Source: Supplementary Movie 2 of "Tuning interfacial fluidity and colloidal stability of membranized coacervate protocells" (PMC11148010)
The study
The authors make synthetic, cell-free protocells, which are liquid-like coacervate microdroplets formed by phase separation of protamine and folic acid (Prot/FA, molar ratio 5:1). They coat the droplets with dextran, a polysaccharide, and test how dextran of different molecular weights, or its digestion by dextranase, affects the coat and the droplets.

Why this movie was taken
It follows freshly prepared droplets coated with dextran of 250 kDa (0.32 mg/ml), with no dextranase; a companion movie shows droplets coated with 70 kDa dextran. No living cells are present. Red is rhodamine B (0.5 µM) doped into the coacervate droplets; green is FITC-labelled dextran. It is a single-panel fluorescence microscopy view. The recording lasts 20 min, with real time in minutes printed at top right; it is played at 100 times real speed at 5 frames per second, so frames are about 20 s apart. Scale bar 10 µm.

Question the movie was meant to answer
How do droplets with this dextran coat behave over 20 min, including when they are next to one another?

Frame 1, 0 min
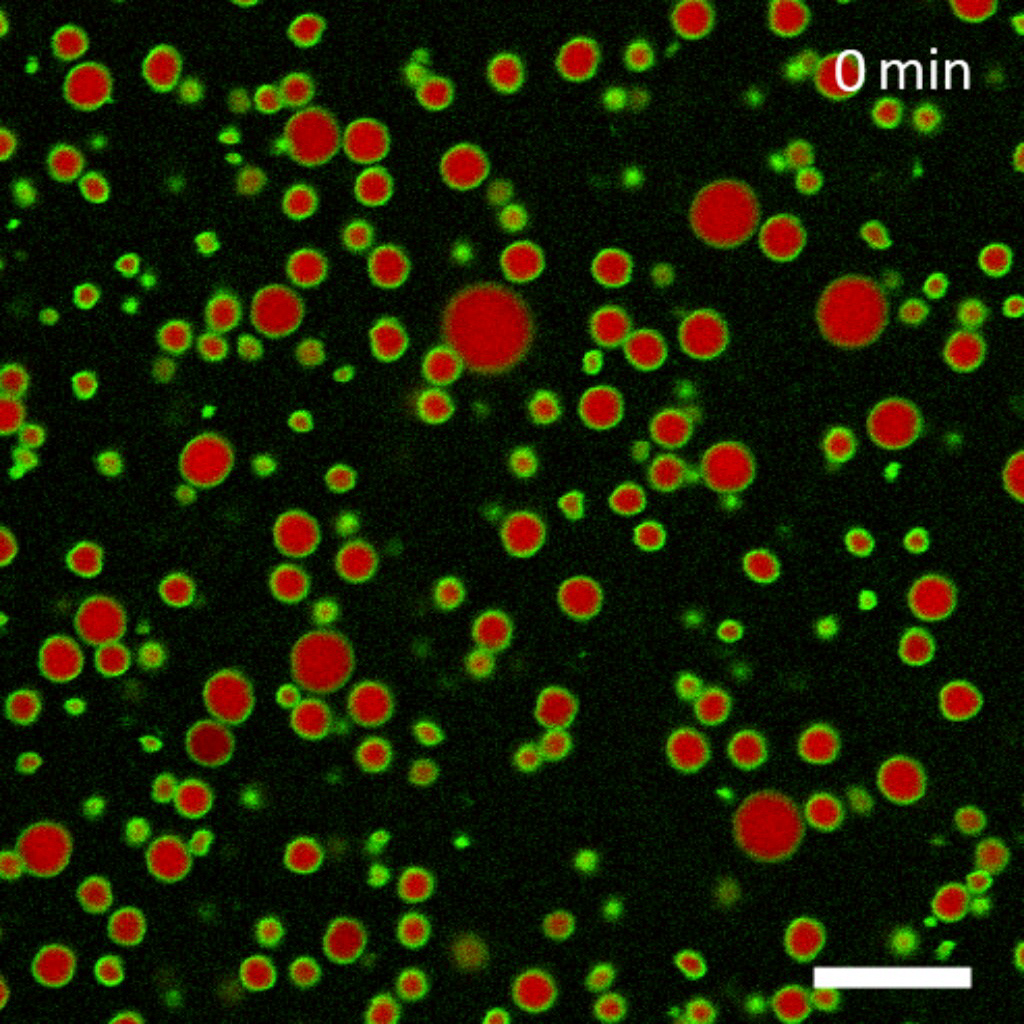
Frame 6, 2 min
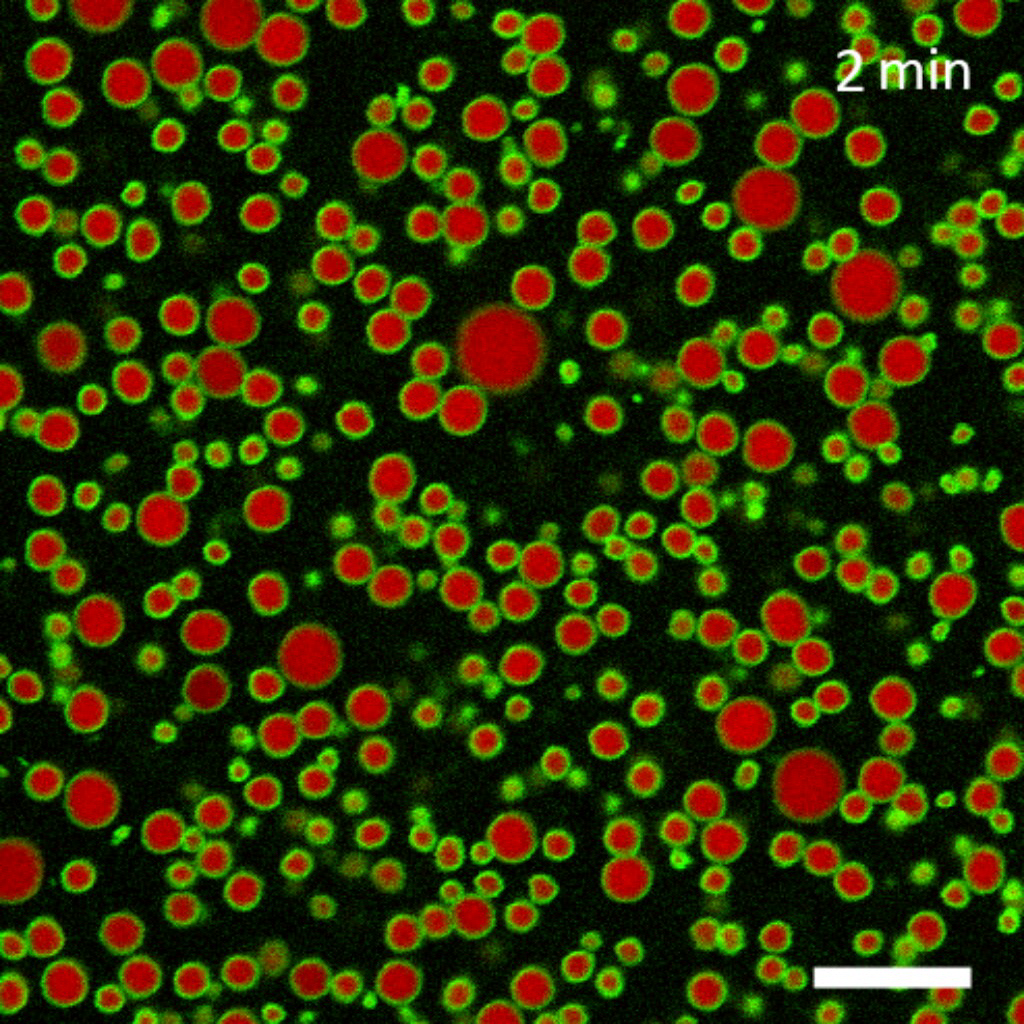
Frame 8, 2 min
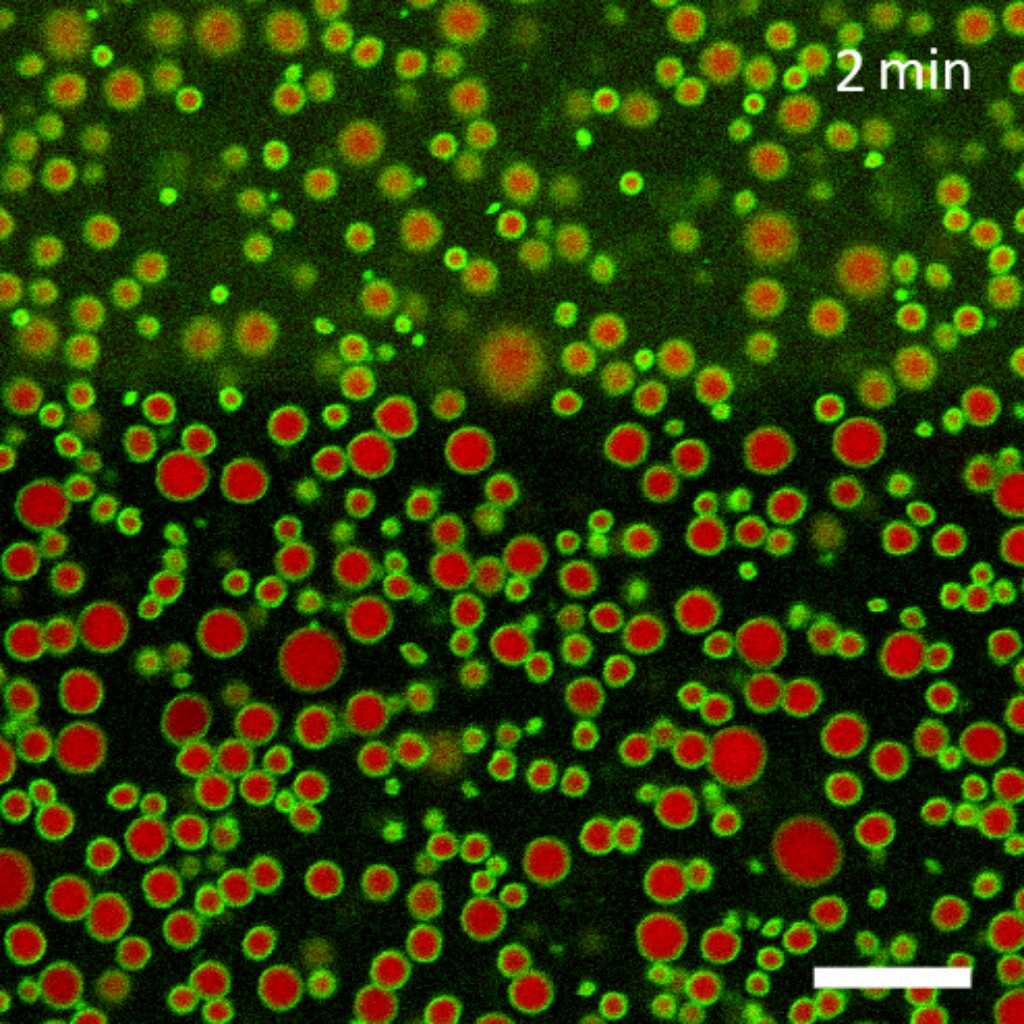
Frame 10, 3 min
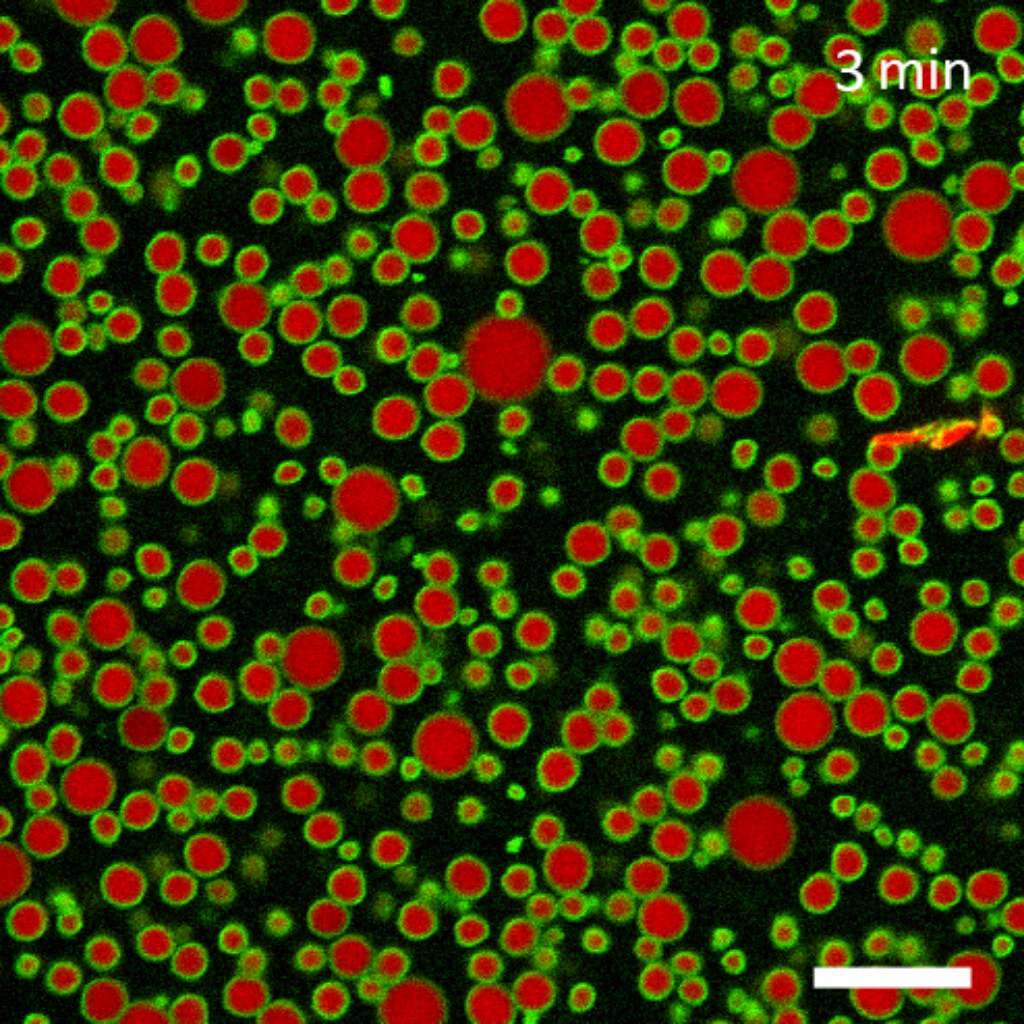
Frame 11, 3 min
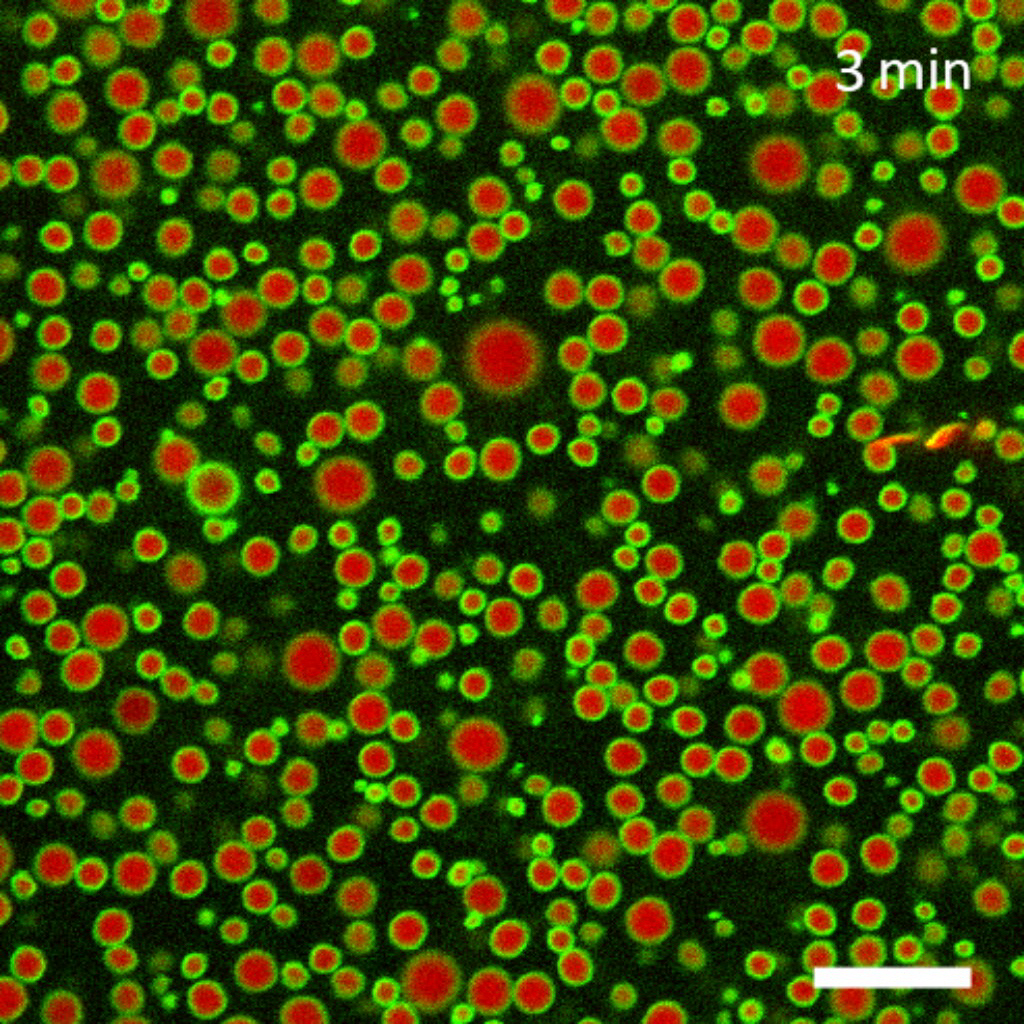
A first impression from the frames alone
Rhodamine evens out between separate droplets, but far more slowly than free small-molecule exchange should allow. Seen: according to the notes, this core rises gradually from about 63% of the rhodamine signal of similar-sized droplets to 75% at 6 min and 86% at 20 min, with no step at either encounter and no growth. Established: a small dye entering a droplet through water needs roughly K·R²/(3D), where K is the partition coefficient. For R of 1.5 µm, an assumed K of 1000 and D of a few hundred µm²/s, this is seconds. Inference: closing the gap over 15–20 min therefore needs very strong dye binding, a resistive dextran/protamine skin, or a droplet whose composition (protamine:folate ratio, water content) differs and slowly relaxes. The last would mean that droplets from one preparation stay chemically distinct for tens of minutes, which matters for their use as protocells. The summary stressed that the coat lets dye through; the slowness may be the more surprising part.

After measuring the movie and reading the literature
Some droplets stay dye-poor for many minutes
Three droplets in a mixture of artificial cells held less red dye than their neighbours and caught up only partly in up to 20 minutes, and one fusion in a companion movie suggests such droplets may be made of slightly different material, though nobody has measured what they contain.

First, what is missing. Nobody measured what the dim droplets contain, and bleaching, partitioning and 3D tests cannot be run on these files. The slow evening out seen here did not repeat in the one companion movie that could test it.

The observation is real. Droplet A, about 2.7 µm wide, starts at 0.64 of the red signal of same-size neighbours, reaches 0.74 at 6 min and 0.86 at 20 min. There is no sustained step and the radius changes little (20.6 to 21.9 px), so fusion with brighter droplets cannot supply the rise. A is as sharp as its neighbours, background subtraction leaves 0.637 to 0.842, and the reference brightens rather than bleaching. Two more dim droplets, B and C, move from 0.845 to 0.876 and from 0.861 to 0.913. So 3 of 3 followed droplets move toward the crowd and none arrives.

The reading is less secure. Forced to end at equality, A's time constant is 20 min; left free it is 10 min with a plateau at 0.89 and a smaller residual. Supply through water would need a partition coefficient of about 4e5 to 8e5 (inference). Slow diffusion inside should leave a dark centre, but the profile rises flat. That leaves an interface barrier, known in LAF-1 droplets, or different material.

Movie 1, with 70 kDa dextran, bears on this. One dim droplet does not catch up while alone. It fuses with a bright one, no coat is visible between them, and the outline becomes round. Yet the boundary is found in 27 of 27 frames over 8.7 min, with dim/bright 0.74-0.79 at first and 0.81 at the end, and it does not broaden. A coat alone does not explain this; different material does so most simply. It is one fusion in one slice under a different coat, depth overlap is possible, and an earlier bright cap in the same droplet faded within about a minute.

I favour the first reader's third option, different material that relaxes slowly (55%), over the title's slow dye exchange.

The paper does not discuss this in the text read, Figs 1, 3, 4 or Supplementary Figs 1-3. Slow exchange, dye barriers and multiphase coacervates are each known; spontaneously dim droplets in one batch were not found. Decisive tests: bleach whole dim and bright droplets, label protamine separately, and image a fused dim zone in three dimensions.

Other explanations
1. Resistive coat or interface slowing dye entry (22%). For: flat profile, slow rise, coat present, and Movie 1 has a different coat, so it does not directly test the 250 kDa one. With R 1.31 µm and tau 20 min, conductance R/(3tau) is about 3.6e-4 µm/s, higher than 7.4e-5 for LAF-1 droplets, so possible. Against: lasting dim zone after fusion in Movie 1; A's green rim is dimmer than same-size droplets at 8 of 9 frames checked (110 against 139 at f1, 112 against 128 at f61; reversed at f30, 145 against 138), which does not suggest a thicker coat.
2. Very strong binding with supply through water (10%). 10-20 min and an assumed D of 400 µm²/s need K of about 4e5 to 8e5; K was not measured. Against: lasting dim zone in Movie 1.
3. Slow diffusion inside the droplet (8%). For: if the Movie 1 boundary is a mixing front, sigma of about 0.4 µm after 8.7 min gives D of at most about 1e-4 µm²/s, slow enough to give tens of minutes for A. Against: A should then fill from its edge with a dark centre, but its profile is flat.
4. Optical artefact: focus, haze, clipping, bleaching (5%). Checked; none can give a gain of 60 grey levels against 23. Display gamma is unknown and could change absolute ratios.
5. Silent fusion with brighter droplets: disfavoured. It needs about 1.6 volumes added (radius about +37%); seen about +6%.

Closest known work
PMC11424094 (opened), nearest: theory of condensate exchange limited by water, interior or interface; cites R 1 µm LAF-1 droplets recovering in about 4570 s against predicted 4 s and 60 s, with uniform recovery as a sign of interface resistance. Same: micron droplet, slow and uniform. Differs: protein scaffold, deliberate bleach, no coat.
PMC11338219 (opened): coacervates stabilised in distilled water; small uncharged molecules and 6-8 nt RNA exchange within minutes, 35 nt or longer stay for days. Differs: PDDA/ATP; no dim droplets in the passages read.
Abstract only: PMC4141154, rapid RNA exchange between droplets; PMC12097097, lipid-coated coacervates that block calcein and TAMRA; PMC9919863, slow rhodamine B release from PAH/TPP coacervates; PMC12232295, multiphase coacervates made by design.
Left as new: spontaneously dim droplets in one preparation, three catching up partly, one keeping its dimness as a zone after fusion. Not found in 7 searches.

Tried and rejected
First measurement run returned nothing. First track of A jumped to a neighbour at f20, redone with hand-placed seeds. Apparent growth of B at f24 was a swap to droplet C. Population relaxation: 25 long tracks, slope of late on early deviation 0.74, but regression to the mean is included and the dim droplets were not among them. First Movie 1 boundary fit hit the wrong region at f41-58 and was replaced by a check. Size dependence of tau (A, B, C) too uncertain to use. The source paper was first read before the Movie 1 boundary tests, so the order asked for was not fully kept.

